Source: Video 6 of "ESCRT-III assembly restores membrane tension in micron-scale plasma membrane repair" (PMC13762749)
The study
The authors wound the epidermis of living young adult C. elegans with a UV laser, a glass needle or ultrasound, film the wounds, and test what the ESCRT-III machinery, in particular its subunit VPS-32 (the worm ortholog of CHMP4B), does after plasma membrane wounds of different sizes.

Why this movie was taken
It films VPS-32 together with a plasma membrane marker after a large wound (about 10 µm) made with a Micropoint UV laser in the epidermis (hyp7, a large multinucleated syncytium). No mutation or RNAi treatment is stated. Green is VPS-32::GFP, from a single-copy transgene under its own promoter; magenta is myr::mKate2, a plasma membrane marker expressed in the epidermis. One panel, both colours merged; overlap looks white. Spinning-disk confocal, one image every 30 s, played at 10 frames/s. The printed clock (HH:mm:ss, time after wounding) runs from 00:00:00 to 02:00:00. Scale bar 10 µm. The wound position is not marked in the frames shown.

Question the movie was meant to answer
Do the distributions of VPS-32 and the membrane marker change after a large laser wound, and if so where, when, and how do they relate to each other?

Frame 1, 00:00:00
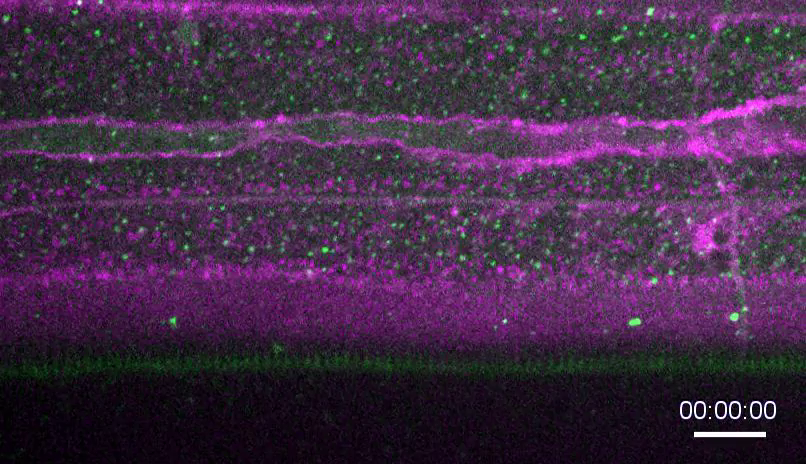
The adult epidermis of *C. elegans* is mostly hyp7, a syncytium whose many nuclei share one cytoplasm beneath the cuticle, so a hole in its plasma membrane threatens a large common compartment. Myr::mKate2 is anchored to the inner leaflet by its lipid tail and reports that membrane. The two bright lengthwise lines are probably the borders between hyp7 and the narrow seam syncytium, with hyp7 on either side. Toward the body edge, the smoother marker-rich band with few puncta is probably the thin hyp7 sheet over body-wall muscle; the faintly striped edge is probably cuticle.

VPS-32 is the main filament-forming ESCRT-III subunit. In other cells, ESCRT-III subunits cycle between cytosol and membrane, where their polymers, remodelled by the ATPase VPS4, constrict and cut membrane necks, as in endosomal sorting. In cultured cells they also gather at small wounds after calcium entry. A roughly 10 µm hole probably exceeds what shedding alone could remove, so the movie asks whether VPS-32 comes at all, and where relative to membrane.

At time zero the tissue looks unresponsive: VPS-32 sits in scattered puncta, probably largely endosomal, over a faint cytosolic haze, mostly apart from membrane-marker puncta. Neither marker forms a ring or cluster, and no gap betrays the wound.

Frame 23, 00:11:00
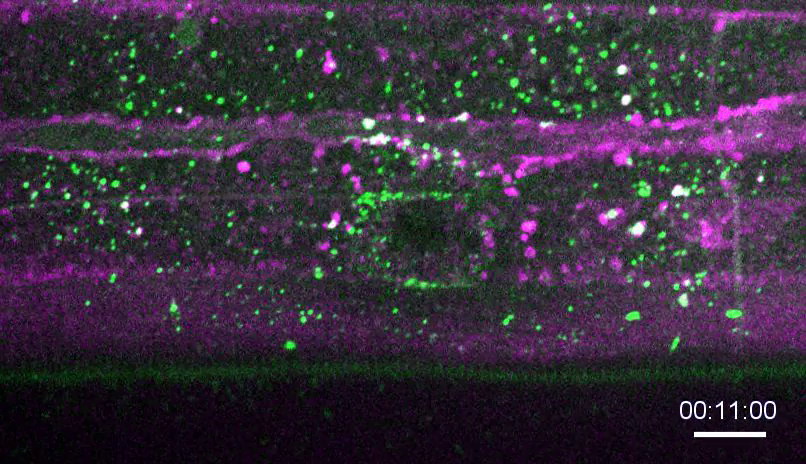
The wound has opened in hyp7 between the seam and the muscle-covering sheet, and the epidermis is answering on two scales. A gap in the membrane marker is already visible at 30 seconds, about 4 µm across, and widens to about 8 µm by 2 minutes, so membrane loss or retraction continues after the laser hit. VPS-32 is gathering along its seam-facing side by then. The muscle-facing side follows by about 5 minutes, and both accumulations persist as beaded arcs, an incomplete ring. Calcium entry probably triggers this recruitment, but the arcs follow pre-existing lengthwise boundaries, so local anatomy may shape them.

The membrane marker gathers into coarse clumps around the wound, many with little VPS-32. The nearby seam border breaks up into puncta carrying both markers, perhaps damaged membrane being remodelled or internalised.

Farther away, even across the seam, VPS-32 puncta grow brighter and larger, mostly between 3 and 8 minutes, leaving puncta-poor zones beside the wound. VPS-32 is probably loading onto endosomes, or endosomes are clustering, in response to a spreading signal. Diffuse marker fades, partly perhaps by bleaching. The dark centre persists, so closure isn't evident.

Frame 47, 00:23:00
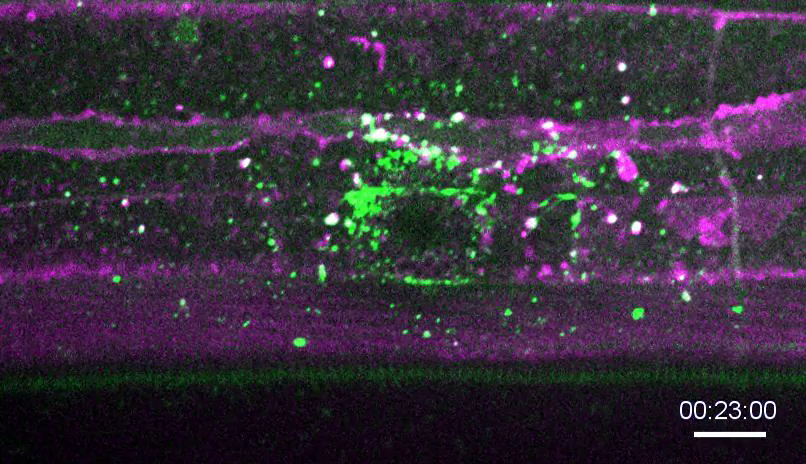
The epidermis now concentrates VPS-32 at the wound while the distant response subsides. From about 13 minutes, the beaded seam-facing arc thickens, mainly at one end, where puncta coalesce into a dense mass. A second cluster builds between that arc and the damaged seam border, while the muscle-facing arc changes little. Over the same minutes, most distant puncta fade or disappear, and across the seam they fall below their starting level by about 20 minutes, so the earlier distant brightening was transient. Bleaching alone cannot explain opposite changes near and far. VPS-32 probably leaves distant endosomes and reassembles at the wound, though endosomes could also be travelling there.

From about 19 minutes, short VPS-32 strands appear in hyp7 beyond the wound's other side, perhaps on tubular or folded membrane. Some marker-only clumps gain VPS-32, suggesting that membrane gathers there first and ESCRT-III loads later. The dense VPS-32 mass shows the other order: its VPS-32 signal rises by about 70% while the marker there does not increase. Faint marker-lined vesicles appear at the wound's muscle-facing margin, but the dark centre persists.

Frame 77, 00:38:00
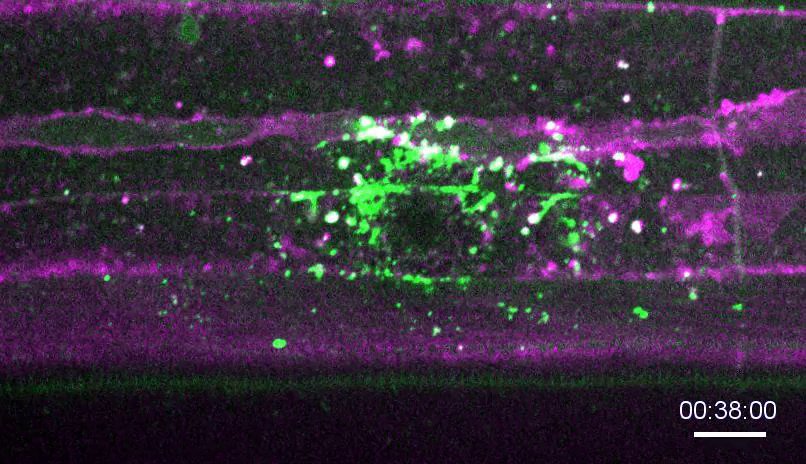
The epidermis now extends its VPS-32 assembly sideways through hyp7 rather than closing it over the hole. A strand emerges at about 28 minutes, roughly 10 µm from the wound edge, and is distinct by 30 minutes; it then thickens and gains a side branch. It lies on the same faint, marker-bearing lengthwise line as the seam-facing arc, strengthening the idea that existing membrane folds or boundaries guide assembly. VPS-32 probably polymerises there or accumulates on tubular membrane, although fusing endosomes could look similar.

Beyond the wound's opposite side, the earlier strands thicken, and a curved band carrying both markers consolidates near the seam. Along the damaged seam border, mixed puncta merge into larger patches, consistent with ESCRT-III remodelling accumulated membrane. The dense wound-edge mass still carries little marker.

Distant puncta across the seam keep fading. The dark centre persists without a continuous membrane sheet, so VPS-32 enrichment alone does not demonstrate repair.

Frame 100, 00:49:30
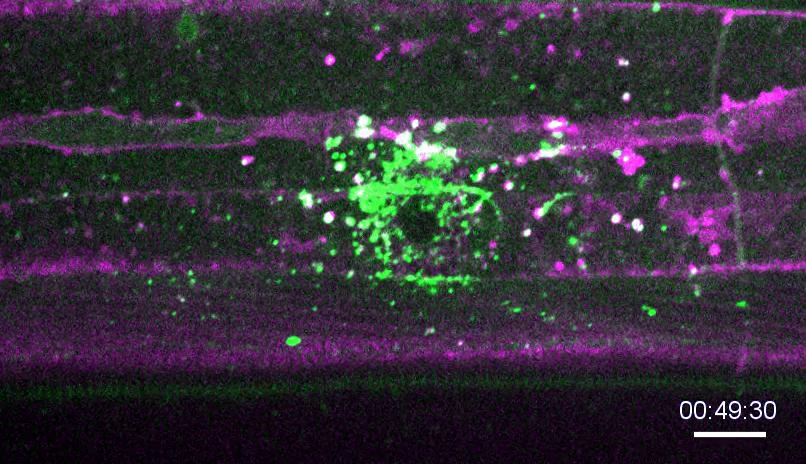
The epidermis now draws its VPS-32 response inward and begins to gather membrane at the wound. From about 42 minutes, VPS-32 puncta fill the wound margin, first near the dense mass and then on the muscle-facing and opposite sides, so the centre lacking VPS-32 puncta narrows from about 10 to 5 µm. The marker-poor centre narrows less, from about 7 to 6 µm. The last gap in the seam-facing arc fills by about 46:30, making a continuous bar, and by 49:30 a faint curved VPS-32 line descends from its far end, making the enclosure more ring-like.

The membrane marker, nearly flat around the wound since 10 minutes, rises by about a third over these minutes, even within the dense mass that was marker-poor. VPS-32 was thus there before this membrane arrived, probably as vesicles or folds being delivered to the rim.

Meanwhile, the outlying assemblies shrink. The lateral strand shortens after about 42 minutes, leaving a compact spot rich in both markers, so the sideways extension I described was transient. Strands beyond the opposite side thin, and the curved band near the seam contracts to a patch. VPS4-driven disassembly could return subunits to the wound, or tubular membrane could be rounding into vesicles. No continuous membrane covers the hole.

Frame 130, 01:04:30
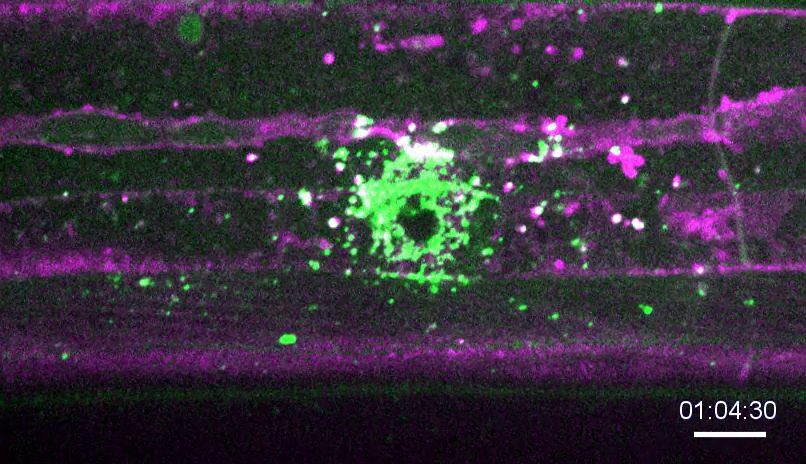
Hyp7 now completes a VPS-32 collar around the wound, but the hole hardly shrinks. The collar grows from the dense mass around the muscle-facing side. Meanwhile, scattered puncta on the opposite side multiply and link into a beaded network by about 57-62 minutes, enclosing the centre by 01:04:30. This inner collar forms inside the faint curved line I emphasised earlier, and the straight muscle-facing arc stays separate outside it. The inner assembly therefore follows the wound edge, while the outer arcs probably follow existing anatomy. On the seam-facing side, a thin VPS-32 bridge already partly cuts off a small dark pocket.

Membrane builds up together with the collar: the marker around the hole rises by about another third, while diffuse marker across the seam stays flat. In related needle wounds of hyp7, myr::mKate2 also increases at the wound periphery from 15 minutes to 3 hours [PMC10176212]. Vesicles or membrane folds are probably packing at the rim, where VPS-32 could remodel or hold them; the ring itself shows no purse-string-like contraction, and no marker covers the centre, which stays near 5 µm.

The strand beyond the opposite side shrinks to mixed puncta by about 57 minutes, continuing the loss of outlying assemblies, while the mixed seam-border patches persist.

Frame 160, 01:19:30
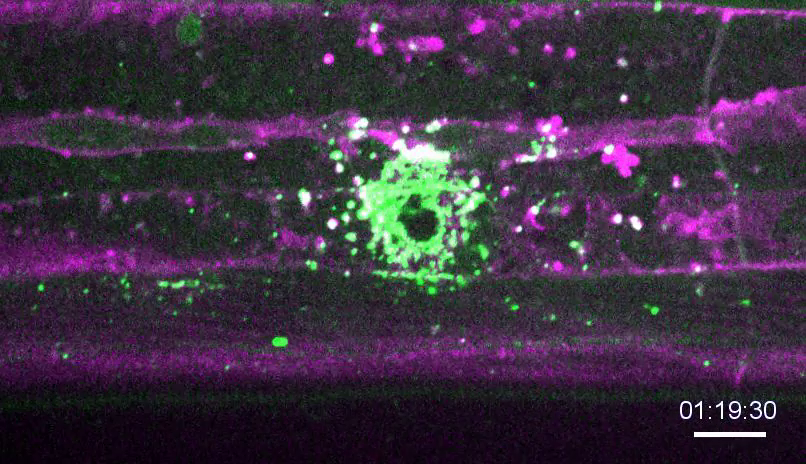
Hyp7 consolidates the VPS-32 collar while the dark centre stays near 5 µm, so ring completion and closure are clearly separate here. The collar's inner rim becomes smoother and more continuous, especially on the side away from the dense mass, where small beads merge into fewer, coarser ones. VPS-32 is probably stabilising or remodelling membrane packed at the rim; a slow balance of polymer assembly and VPS4-driven turnover would also keep the ring this steady.

Membrane marker keeps accumulating in the collar, by about 15% over these minutes, while VPS-32 brightness levels off near the display limit. The membrane build-up therefore trails VPS-32: around the hole the marker reaches half of its rise about 14 minutes later. No marker-bearing sheet crosses the centre. The muscle-facing bar and the mixed seam-border patch persist.

Outlying loss is not uniform. Beyond the opposite side, a marker-rich arm grows out beside a mixed punctum and is a distinct curve by about 68 minutes, tipped with VPS-32. In the muscle-covering sheet, roughly 35 µm from the wound, scattered VPS-32 puncta line up into a short lengthwise row, clearest near 79 minutes, perhaps along existing membrane folds.

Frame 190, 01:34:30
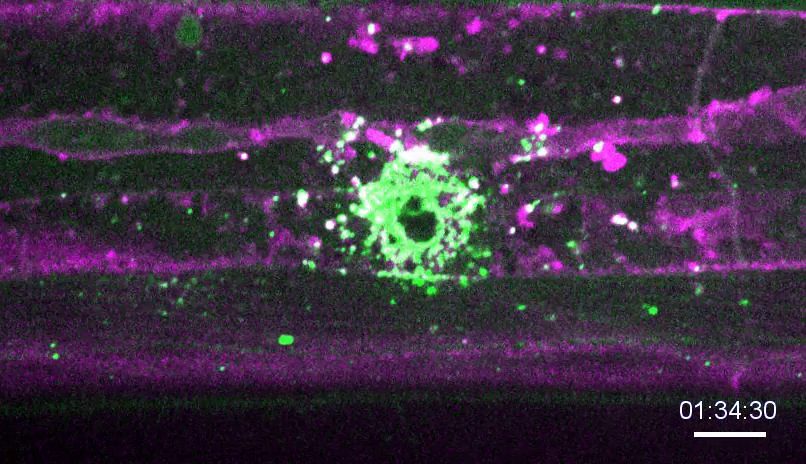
Hyp7 now maintains a nearly steady VPS-32 collar around a dark centre of about 5 µm, so VPS-32 accumulation and closure remain uncoupled here. The inner rim continues to even out into a thick, smooth band. The thin VPS-32 bridge on its seam-facing side still partly separates a small dark pocket from the main opening and hardly changes, so it is a stable feature of the rim and gives no sign of membrane growing across it.

VPS-32 is most concentrated in the inner band, but the membrane marker is not confined to the outside: it continues to rise slowly and by 01:34:30 is about as strong in the inner rim as in the outer beads. The collar is thus membrane throughout, probably vesicles or folds packed around the hole, with VPS-32 densest at the very edge. Outer beads look more mixed partly because very bright VPS-32 masks marker in the band.

In the muscle-covering sheet, the short VPS-32 row breaks up by about 84 minutes and fades to scattered puncta, so that alignment was transient. The muscle-facing bar, seam-border patches and curved marker-rich structure persist, suggesting that wound-associated assemblies are more stable or continually replenished.

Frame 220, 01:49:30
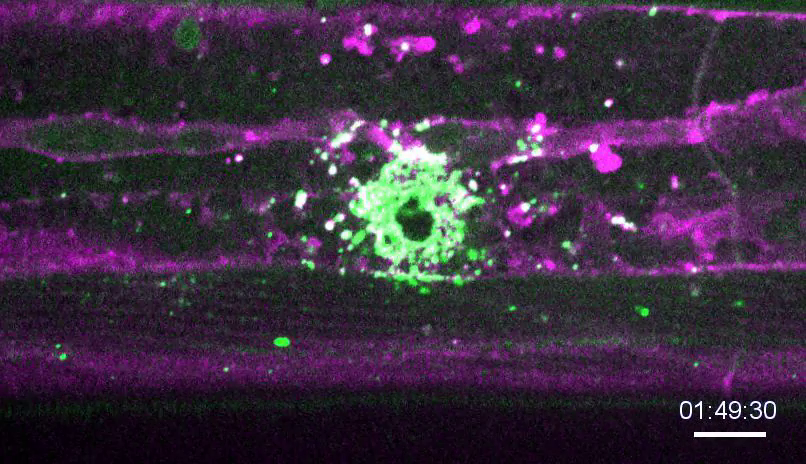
Around a dark centre still about 5 µm across, the VPS-32 collar matures from beads into continuous, coiled bands. On the side opposite the original dense mass, separate outer beads join into thick, looping strands, and fewer isolated beads remain between them. The membrane marker in the collar rises further while VPS-32 barely changes, as expected if vesicles or folded membrane are packing together and fusing. Dense VPS-32 filaments drawing neighbouring membranes together could look the same.

The thin VPS-32 bridge on the seam-facing rim flickers in brightness but persists, and the small pocket behind it neither closes nor merges with the main opening. Even where the rim spans part of the gap, the bridge does not extend into a seal.

Near the seam, mixed puncta align into short rods and a more continuous streak, probably loaded onto tubular membrane or the damaged border. The muscle-facing bar persists, while scattered puncta in the muscle-covering sheet continue to fade, leaving VPS-32 concentrated at the wound.

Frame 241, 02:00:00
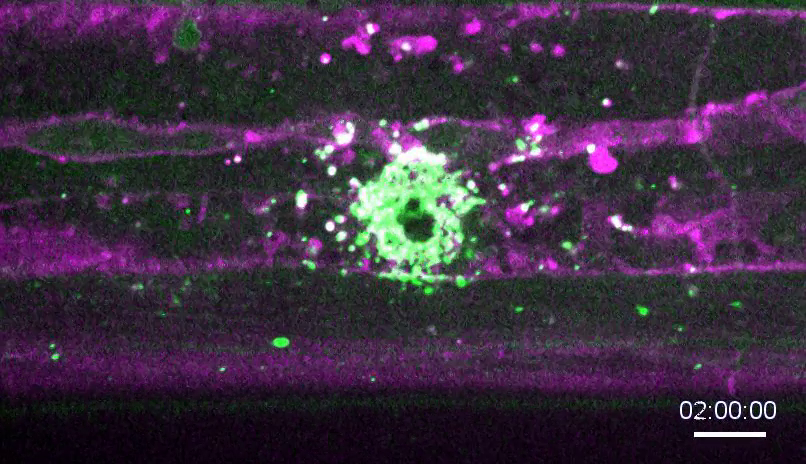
Hyp7 ends the two hours with its VPS-32 collar in a near-steady state around a dark centre of about 5 µm. The looping collar strands barely rearrange, and the bridge and its small seam-facing pocket are still there, so no progressive sealing is visible; only the membrane marker still creeps up in the collar. VPS4-driven turnover within a stable assembly or a long-lived polymer could both look like this. In another animal of this study, a photobleached patch of a one-hour wound aggregate regained at most about half of its VPS-32 signal, mostly within two minutes, and little more by 20 minutes, so both probably contribute.

The clearest remodelling is at the damaged seam border. On the dense-mass side, the mixed rods shorten and gather into a curved, nearly ring-shaped cluster by about 01:55, so that alignment was temporary. Tubular membrane is probably rounding into vesicles or folding together there. The streak on the opposite side persists.

Overall, membrane clumps and VPS-32 arcs appear early, the complete VPS-32 collar only after an hour, with membrane marker filling it more slowly. The dark centre shows only that neither marker fills it; a thin, marker-poor or out-of-focus seal remains possible.

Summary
Hyp7 is a shared-cytoplasm epidermis, so a large hole threatens the whole compartment. VPS-32, an ESCRT-III filament subunit that remodels membranes in other cells, starts as scattered, probably largely endosomal puncta. A gap in the membrane marker appears by 30 seconds and widens to about 8 µm by 2 minutes, when VPS-32 gathers on its seam-facing side; the muscle-facing side follows by about 5 minutes, probably triggered by calcium entry. Membrane marker clumps around the wound, while distant VPS-32 puncta brighten at 3-8 minutes and then fade below their starting level. From 13 minutes VPS-32 concentrates at the wound; strands extend through hyp7 from about 19 minutes, most shrinking again after 42. From then, VPS-32 beads and membrane marker both fill the wound margin, and a VPS-32 collar encloses a dark centre of about 5 µm by 01:04:30. The collar smooths, thickens and coils, and its membrane marker keeps rising to 02:00:00 after VPS-32 has levelled off. VPS-32 probably remodels or stabilises membrane packed at the rim; the movie shows no sealing membrane across the centre.

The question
Yes, both distributions change, and the movie answers where and when clearly, and much of how they relate. VPS-32 goes from scattered puncta (00:00:00) to partial arcs and a dense mass (00:23:00), a closed collar (01:04:30) and a thick, persistent ring (01:34:30, 02:00:00). The membrane marker is first lost at the wound and clumps around it and along the damaged seam border; from about 42 minutes it also builds its own collar, reaching more than twice its 40-minute level around the hole. VPS-32 leads there: the dense mass forms more than 20 minutes before marker rises in it, and the collar's marker reaches half of its rise about 14 minutes after VPS-32. By 01:34:30 the marker is present throughout the collar, with VPS-32 densest at the inner edge. Bright VPS-32 near the display limit masks marker in the merged image and makes the exact lag uncertain. The movie does not show whether VPS-32 brings the membrane, whether it is needed for repair, or whether the hole sealed.

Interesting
1. Distant VPS-32 puncta brighten transiently, even across the seam, and do so around another large laser wound in this study. A spreading signal may load ESCRT-III onto endosomes, which later release it toward the wound. The change is clear, the cause uncertain. Test: image calcium and endosome markers together with VPS-32, and photoconvert distant VPS-32 to see whether it reaches the wound.

2. Early VPS-32 arcs follow pre-existing lengthwise lines, whereas the later collar follows the hole. Two membrane substrates may be involved: existing folds or attachment boundaries, and newly damaged rim. Moderately sure. Test: wound at different distances from the seam and muscle, and use electron microscopy to identify the membranes.

3. The order of arrival differs by place. At the dense mass and collar VPS-32 comes first and membrane marker follows, whereas some outlying marker clumps gain VPS-32 only later and others, including large ones across the seam, stay mostly marker-only to the end. VPS-32 may help gather membrane at the rim but recognise only particular membranes elsewhere. The order is clear, the cause a guess. Test: follow the marker collar after depleting VPS-32, track clumps in 3D with endosomal and lysosomal markers, and measure VPS-32 turnover with and without VPS-4.

